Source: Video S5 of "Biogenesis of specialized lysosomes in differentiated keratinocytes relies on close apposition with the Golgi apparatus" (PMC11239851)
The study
The authors culture human neonatal primary keratinocytes, either kept proliferative or made to differentiate by adding calcium, and use live imaging, electron microscopy, gene depletion and drugs to ask how the Golgi apparatus and lysosomes relate to each other in these skin cells.

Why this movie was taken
It shows the proliferative (undifferentiated) condition, labelled "control keratinocyte" in the frames, for comparison with a similar movie of a differentiated cell. The cell transiently expresses two tagged proteins. Green is ARF1-GFP (wild-type ARF1), a small GTPase that works at the Golgi, where it recruits the COPI coat for vesicle formation. Red is LAMP1-RFP, a membrane protein of late endosomes and lysosomes. Single panel, both colours merged. There are 22 frames; the printed clock runs from 0 to 437 s, so frames are about 21 s apart if evenly spaced. Scale bar 10 µm. The paper does not say which microscope was used for this particular movie.

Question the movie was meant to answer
In a proliferative keratinocyte, where are the ARF1 and LAMP1 signals, what shapes do they take, and how do they move relative to each other over time?

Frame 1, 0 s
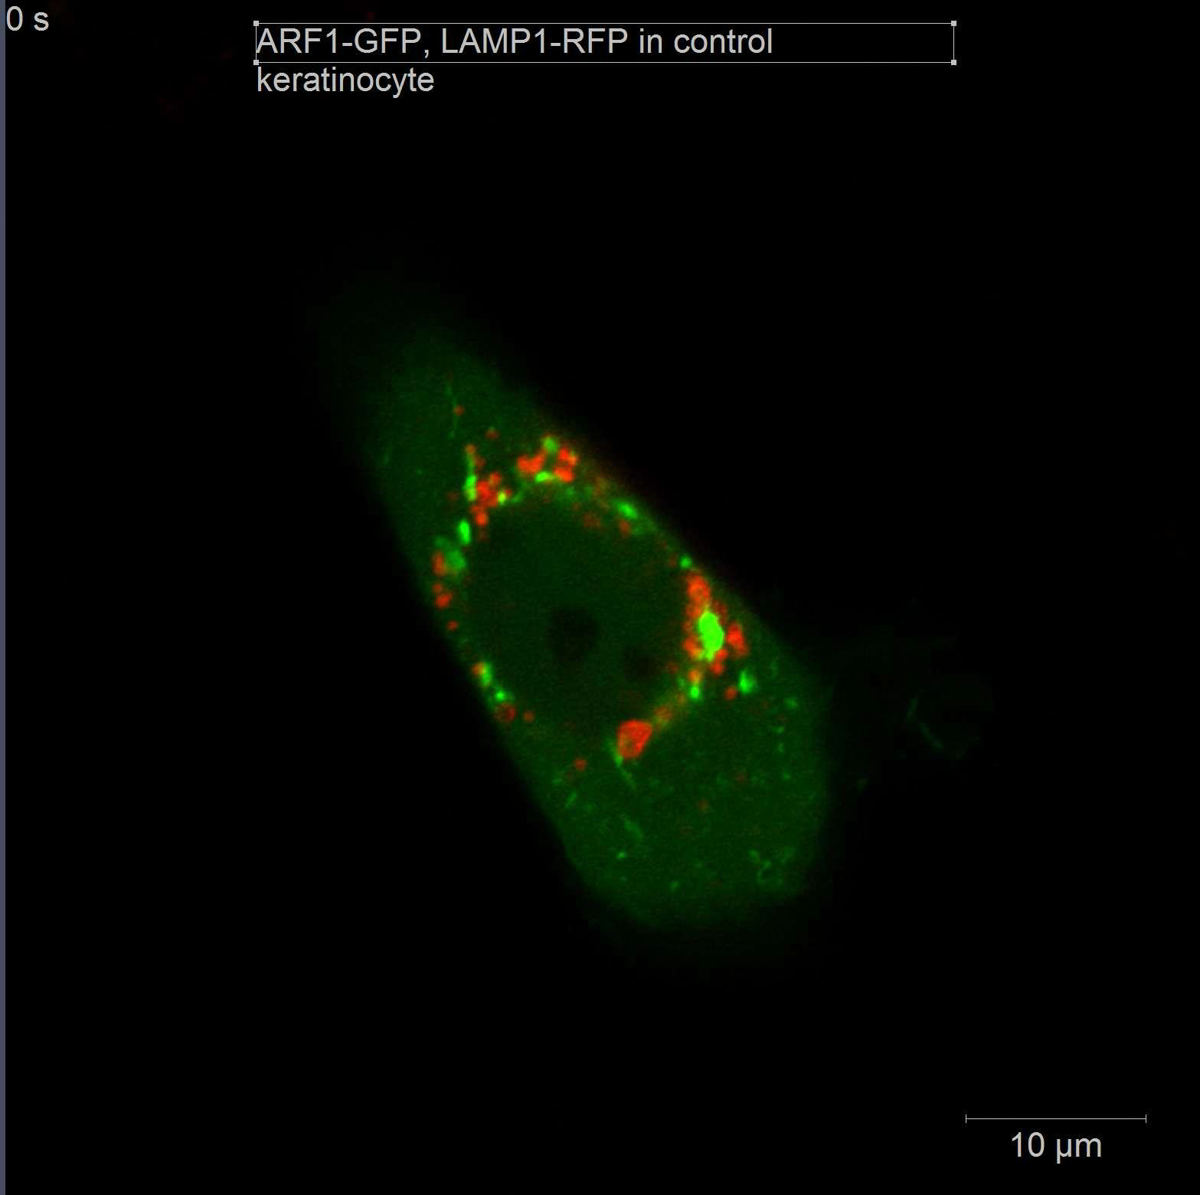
This proliferative keratinocyte keeps its Golgi and lysosomes as neighbouring but largely distinct compartments around the nucleus. ARF1 cycles between a soluble GDP-bound form and a membrane-bound GTP form; at the Golgi, the latter recruits COPI to bud vesicles. This cycle explains the two pools here: a dim haze through the cytoplasm, fainter in the nucleus and absent from the probable nucleoli, and bright membrane-associated structures. LAMP1 marks the late endosomes and lysosomes that receive cargo from both the Golgi and the endocytic route.

The brightest ARF1 mass, about 2–3 µm long, sits beside the nucleus and is probably a Golgi stack cluster. Smaller ARF1 elements curve around the nuclear rim, either separate fragments or one ribbon cut by the optical section. LAMP1 vesicles crowd against these elements, with few spots of overlap; light microscopy cannot tell close packing from true membrane contact. One LAMP1 organelle, about 2 µm across, has a dimmer interior, as expected of an enlarged endolysosome with LAMP1 in its limiting membrane. Fine ARF1 dots and short tubules extend into the broad end of the cell, where LAMP1 is sparse. They are possibly post-Golgi carriers, or the peripheral ARF1 compartments that in HeLa cells sort recycling cargo and then shed ARF1 as they mature into recycling endosomes [PMC11567898].

The movie will test whether these neighbours stay paired, exchange places or merge over seven minutes.

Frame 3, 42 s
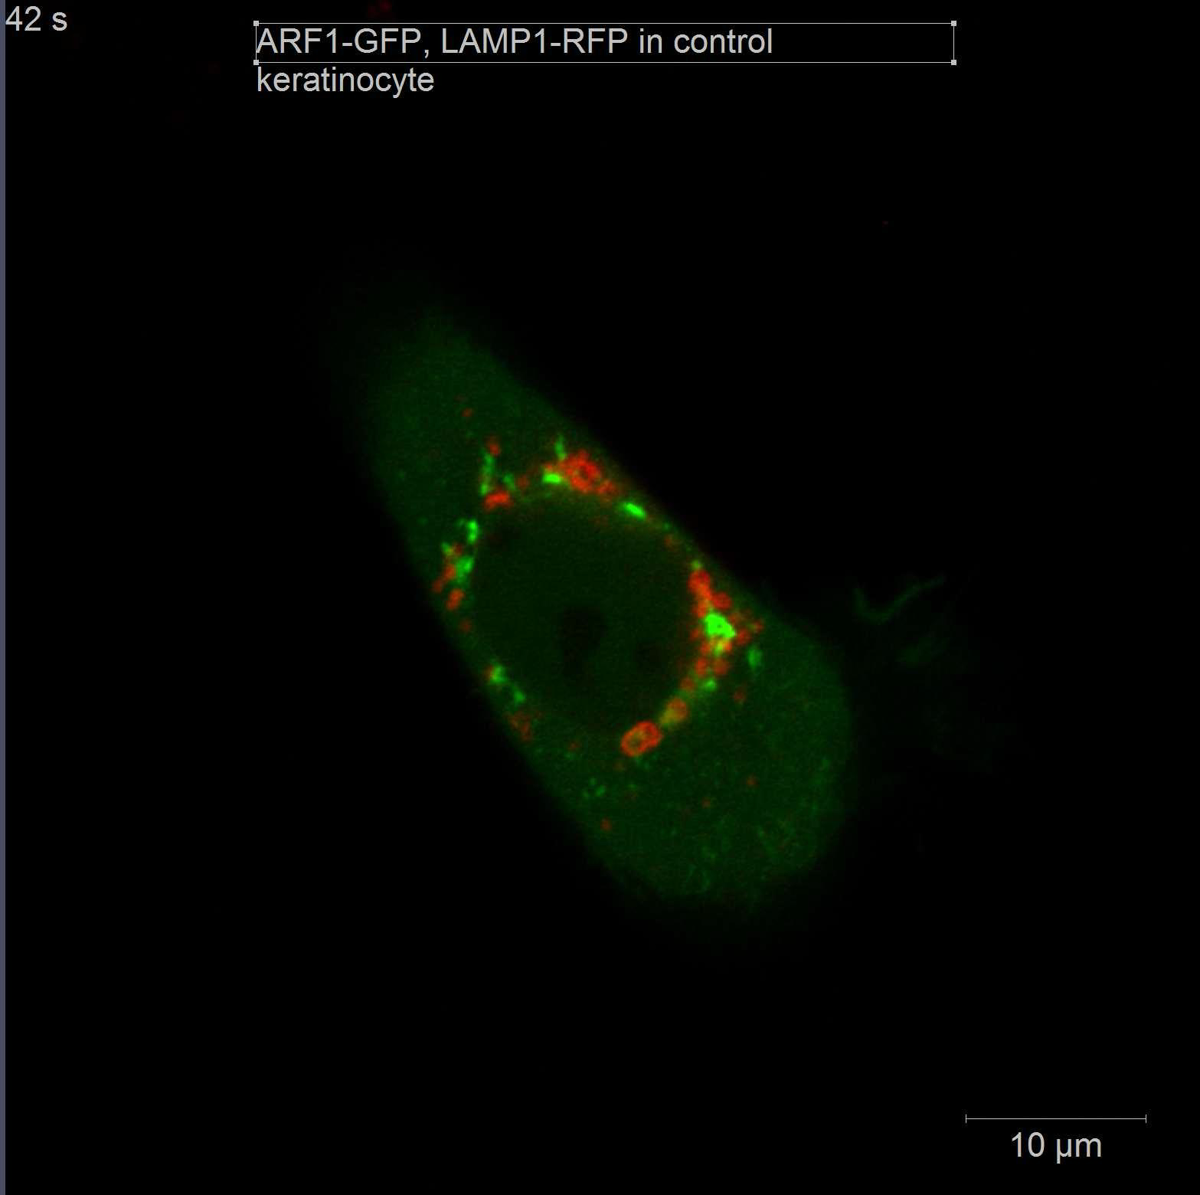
The Golgi stays anchored beside the nucleus while its lysosomal neighbours shuffle around it. Over 42 s the main ARF1 elements keep their places around the nuclear rim, and the brightest one changes from an elongated to a more compact, irregular mass. LAMP1 vesicles still crowd it with little overlap, so there is no sign of merging. Near the narrow end of the cell, LAMP1 vesicles regroup beside two ARF1 elements into what looks like a ring, either one enlarged organelle or several packed together. The large endolysosome now shows a clearer LAMP1 rim and dim lumen; a small focus shift could contribute.

The fine ARF1 dots and tubules in the broad end cannot be matched between frames, and the tubule beside the large endolysosome is gone by 21 s. Such turnover fits motile carriers or ARF1 cycling on and off membranes. Cytosolic and nuclear ARF1 fall together by about a fifth, so bleaching has already begun. One flank of the broad end bulges about 1 µm. Beyond it, faint curved ARF1 strands change shape within a dim sheet reaching about 8 µm from the cell body, probably ruffles on a thin lamella.

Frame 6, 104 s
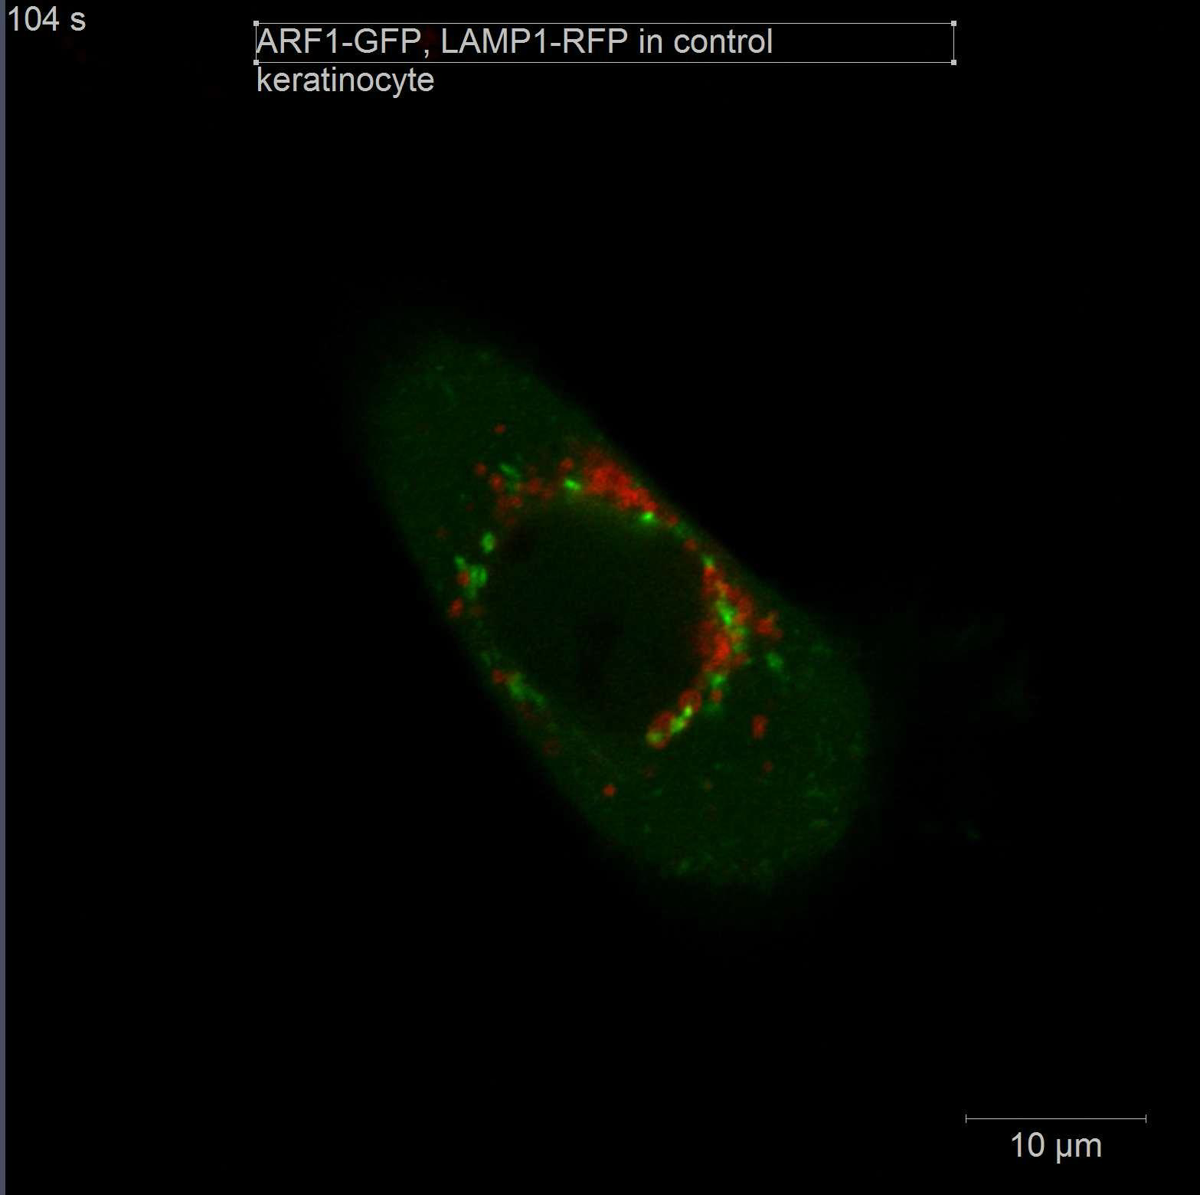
The Golgi and lysosomes keep their shared territory around the nucleus, but their local arrangement is remodelled within a minute. The brightest ARF1 mass first stretches along the nuclear rim, then appears by 104 s as smaller pieces interleaved with LAMP1 vesicles. Most of its dimming is bleaching, because cytosolic ARF1 fades almost as fast; relative to the cytosol, the mass loses only about 15%. Its change of shape is better explained by remodelling of Golgi membrane, or by the section passing through a different level, since the nucleoli also become less distinct.

The closest pairing now involves the large endolysosome. The weak ARF1 signal between it and its smaller neighbour sharpens into a row of bright beads by 84 s, and beads overlap the large organelle's LAMP1 rim at 84 and 104 s. A small Golgi element lodged between them is probable; ARF1 recruited to lysosomal membrane, or simple stacking in depth, remains possible.

The LAMP1 ring near the narrow end becomes a packed, elongated cluster, favouring several grouped vesicles over one enlarged organelle. Elsewhere the markers remain mostly separate, giving no evidence of wholesale merging.

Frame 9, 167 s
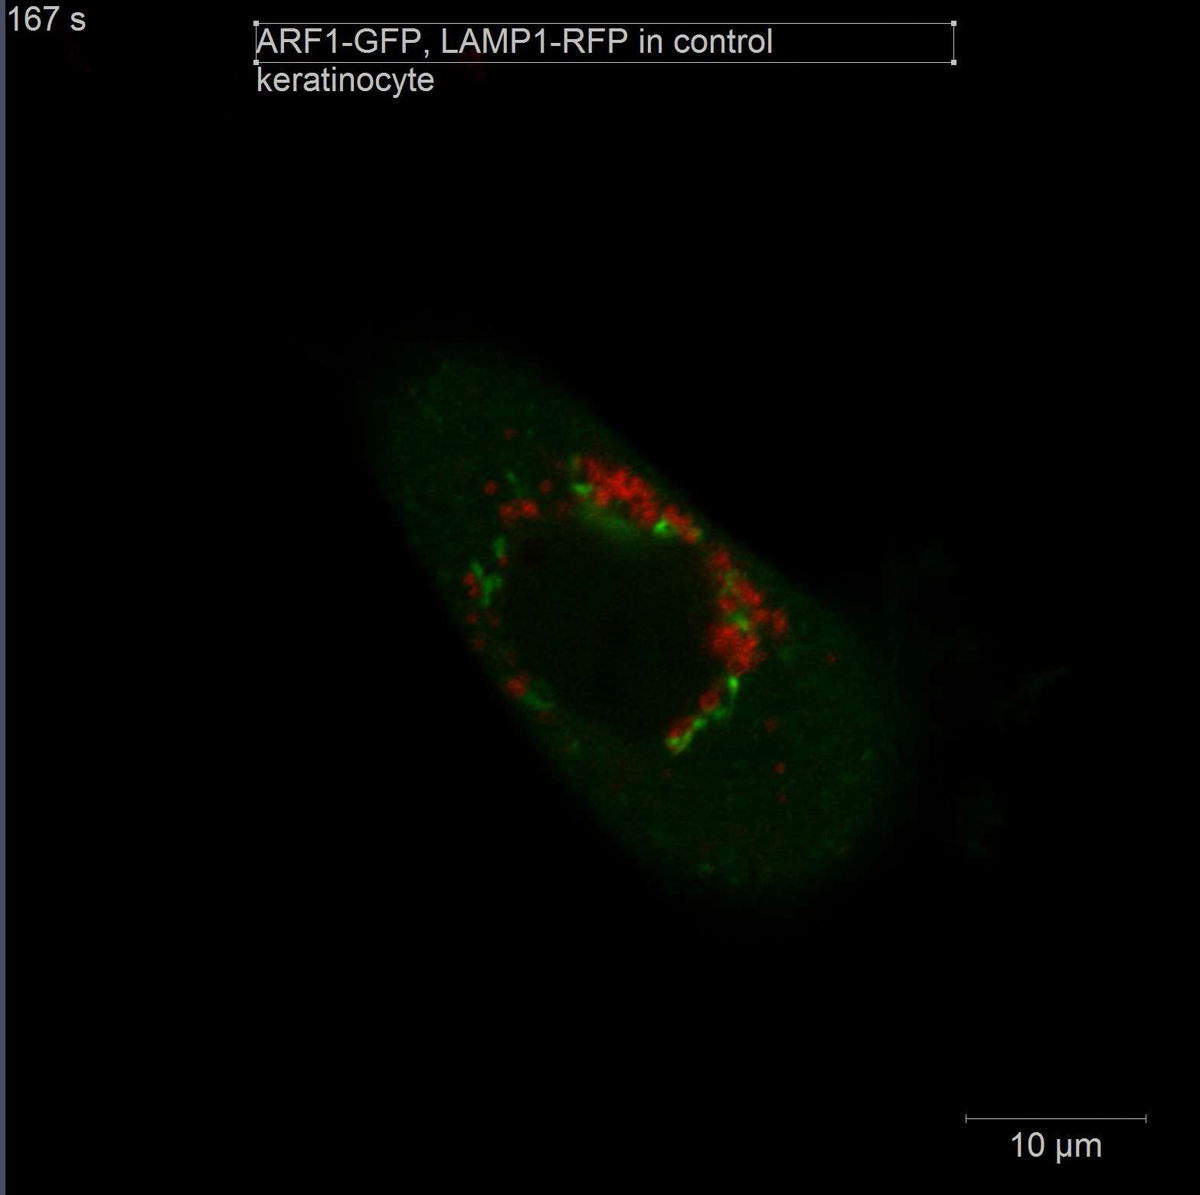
The Golgi elements and lysosomes stay paired around the nucleus, and one pairing becomes more intimate. The ARF1 beads beside the large endolysosome link into an almost continuous strand, 4–5 µm long, by 146 s. At 167 s it runs along both the large LAMP1 organelle and its smaller neighbour, curling round the far end of the large one. Lying mostly alongside them favours a thin Golgi element or tubule over ARF1 spread across the lysosomal membrane, although the curled end still partly overlaps LAMP1.

The former brightest ARF1 mass dims by about a quarter more than bleaching of the cytosol explains. Meanwhile a blurred ARF1 crescent nearly doubles in relative strength at the nuclear rim on the same flank, nearer the narrow end, inside the second LAMP1 cluster. It is probably Golgi lying above or below the section. Total membrane ARF1 around the nucleus keeps pace with the cytosol, so a change of level or redistribution is likelier than release of ARF1 from the Golgi.

The nucleus shifts about 1 µm toward the broad end, and the cell ends and perinuclear organelles travel with it, so the arrangement is carried along. The long axis also turns by about 3°. A crawling keratinocyte could move at this speed, but stage drift is not excluded.

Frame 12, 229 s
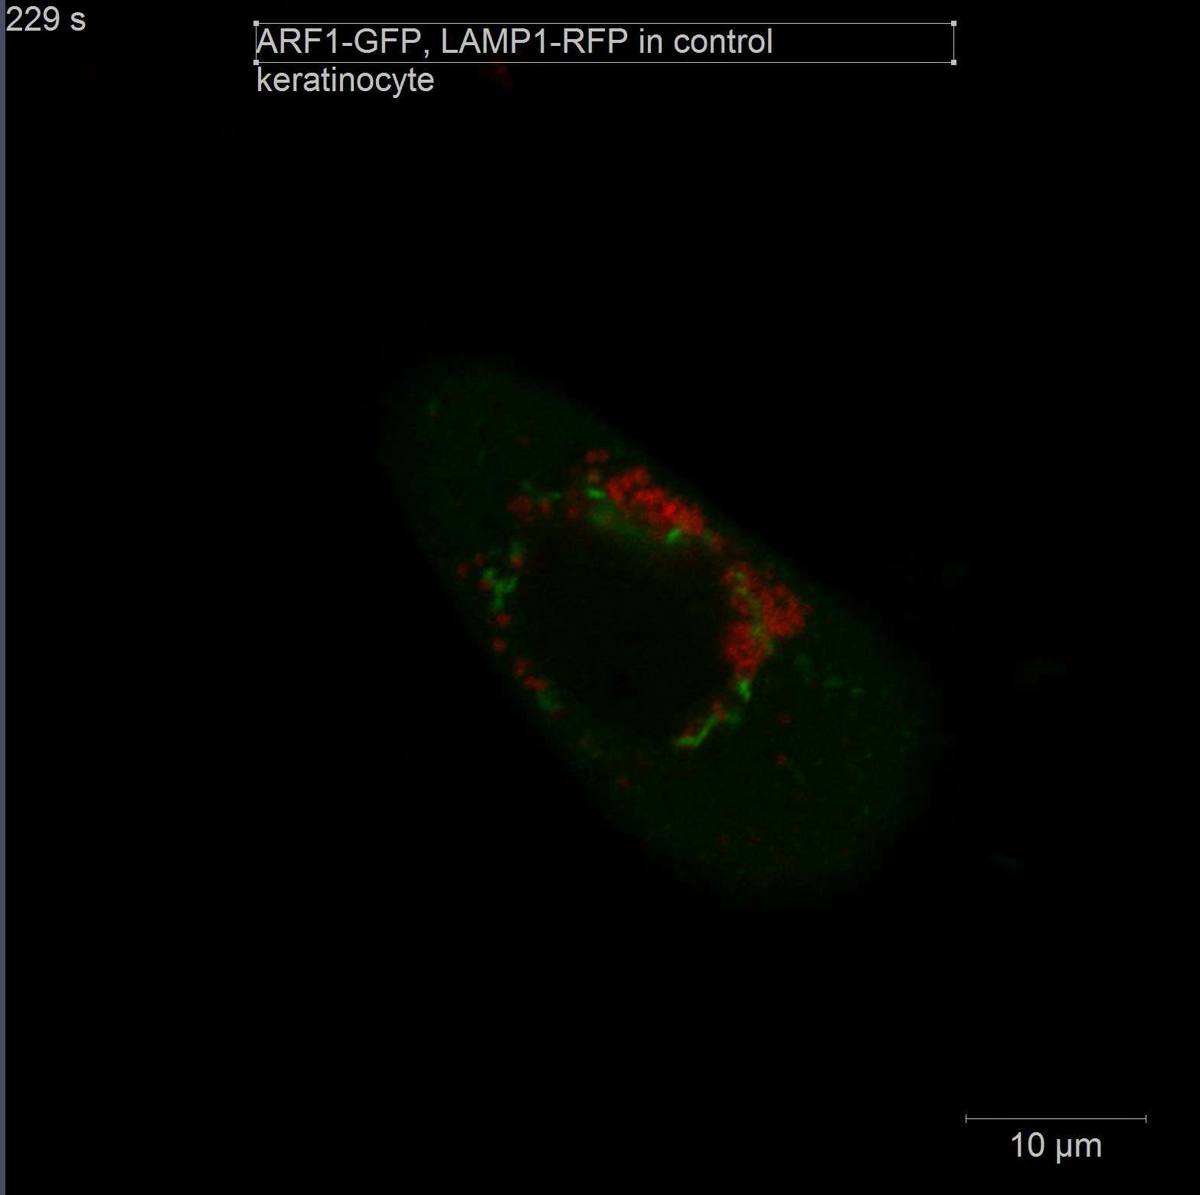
The Golgi element in the largest cluster turns out to be a strand sandwiched between lysosomes. The dim ARF1 pieces left from the once-brightest mass reappear by 188 s as a thin, curved line about 4 µm long, suggesting that the element stretched or came into the section rather than dispersed. LAMP1 vesicles on its outer side spread at 208 s, then pack tightly by 229 s, leaving ARF1 between two lysosome groups. Motor-driven movement probably rearranges these vesicles while the Golgi element holds its course.

Beside the former large endolysosome, the ARF1 strand keeps its length as the LAMP1 signal there weakens to about half the cluster's brightness and no longer forms a clear ring. LAMP1 still flanks the strand on its nuclear side and touches its tip. The strand's persistence while LAMP1 fades favours an independent Golgi element over ARF1 coating a lysosome. ARF1 dots and short tubules stand out in the broad end, possibly carriers.

The thin lamella beyond the broad end shrinks to a few isolated patches by 229 s, through retraction or loss from the section. LAMP1 spots outside the cell shift in the same general direction by a similar distance, about 1 µm, so stage drift probably explains much of the cell's continued displacement.

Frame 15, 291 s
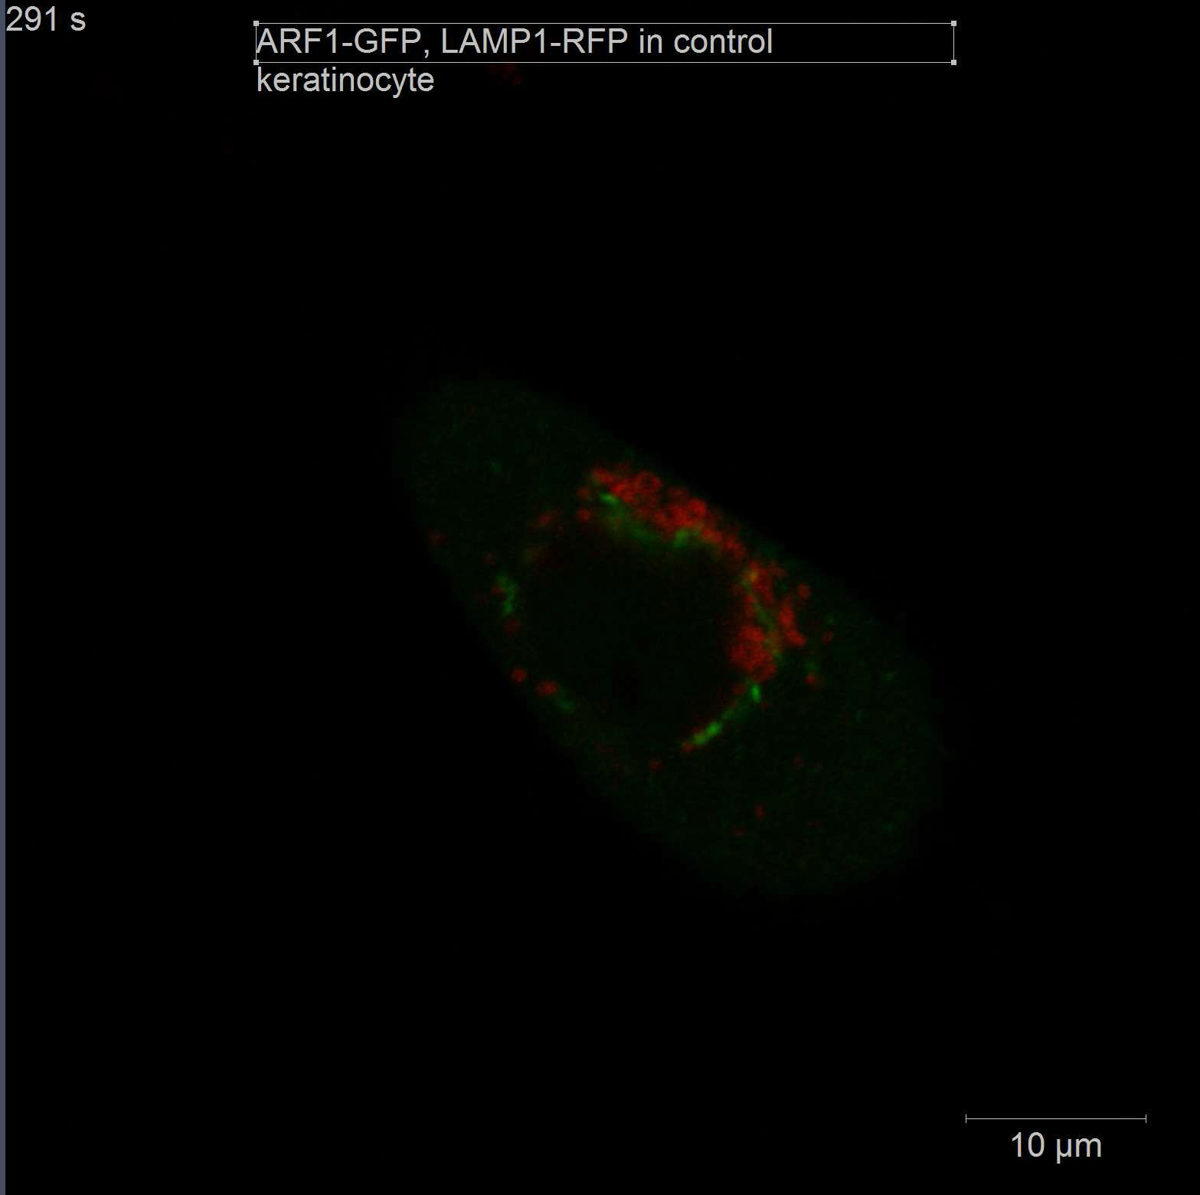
The lysosomes keep rearranging around Golgi elements that hold their course, and the largest cluster now loosens. LAMP1 vesicles on its outer side, packed together at 229 s, spread apart, and by 271 s several separate spots lie on the side toward the broad end. This probably reflects motor-driven dispersal along microtubules, although vesicles entering the section would look similar. The ARF1 strand between the lysosome groups sharpens at 271 s into a continuous curve, about a third brighter against the cytosol than at 250 s, then returns by 291 s without leaving its place. A small focus shift or changing ARF1 occupancy is likelier than disassembly.

At the far end of the lower strand, LAMP1 and ARF1 overlap at 271 s, but by 291 s they are again mostly side by side. Such brief overlap fits a lysosome passing or touching the Golgi element better than lasting fusion. The LAMP1 cluster along the neighbouring ARF1 crescent extends along the nuclear rim, nearly closing the gap to the largest cluster.

Beyond the broad end, the last lamella patches disappear by about 271 s. The lamella has either retracted or been left behind as the section rose, since bleaching alone should not dim it relative to the cytosol. Fewer ARF1 dots are visible in the broad end, possibly through carrier turnover, focus or bleaching.

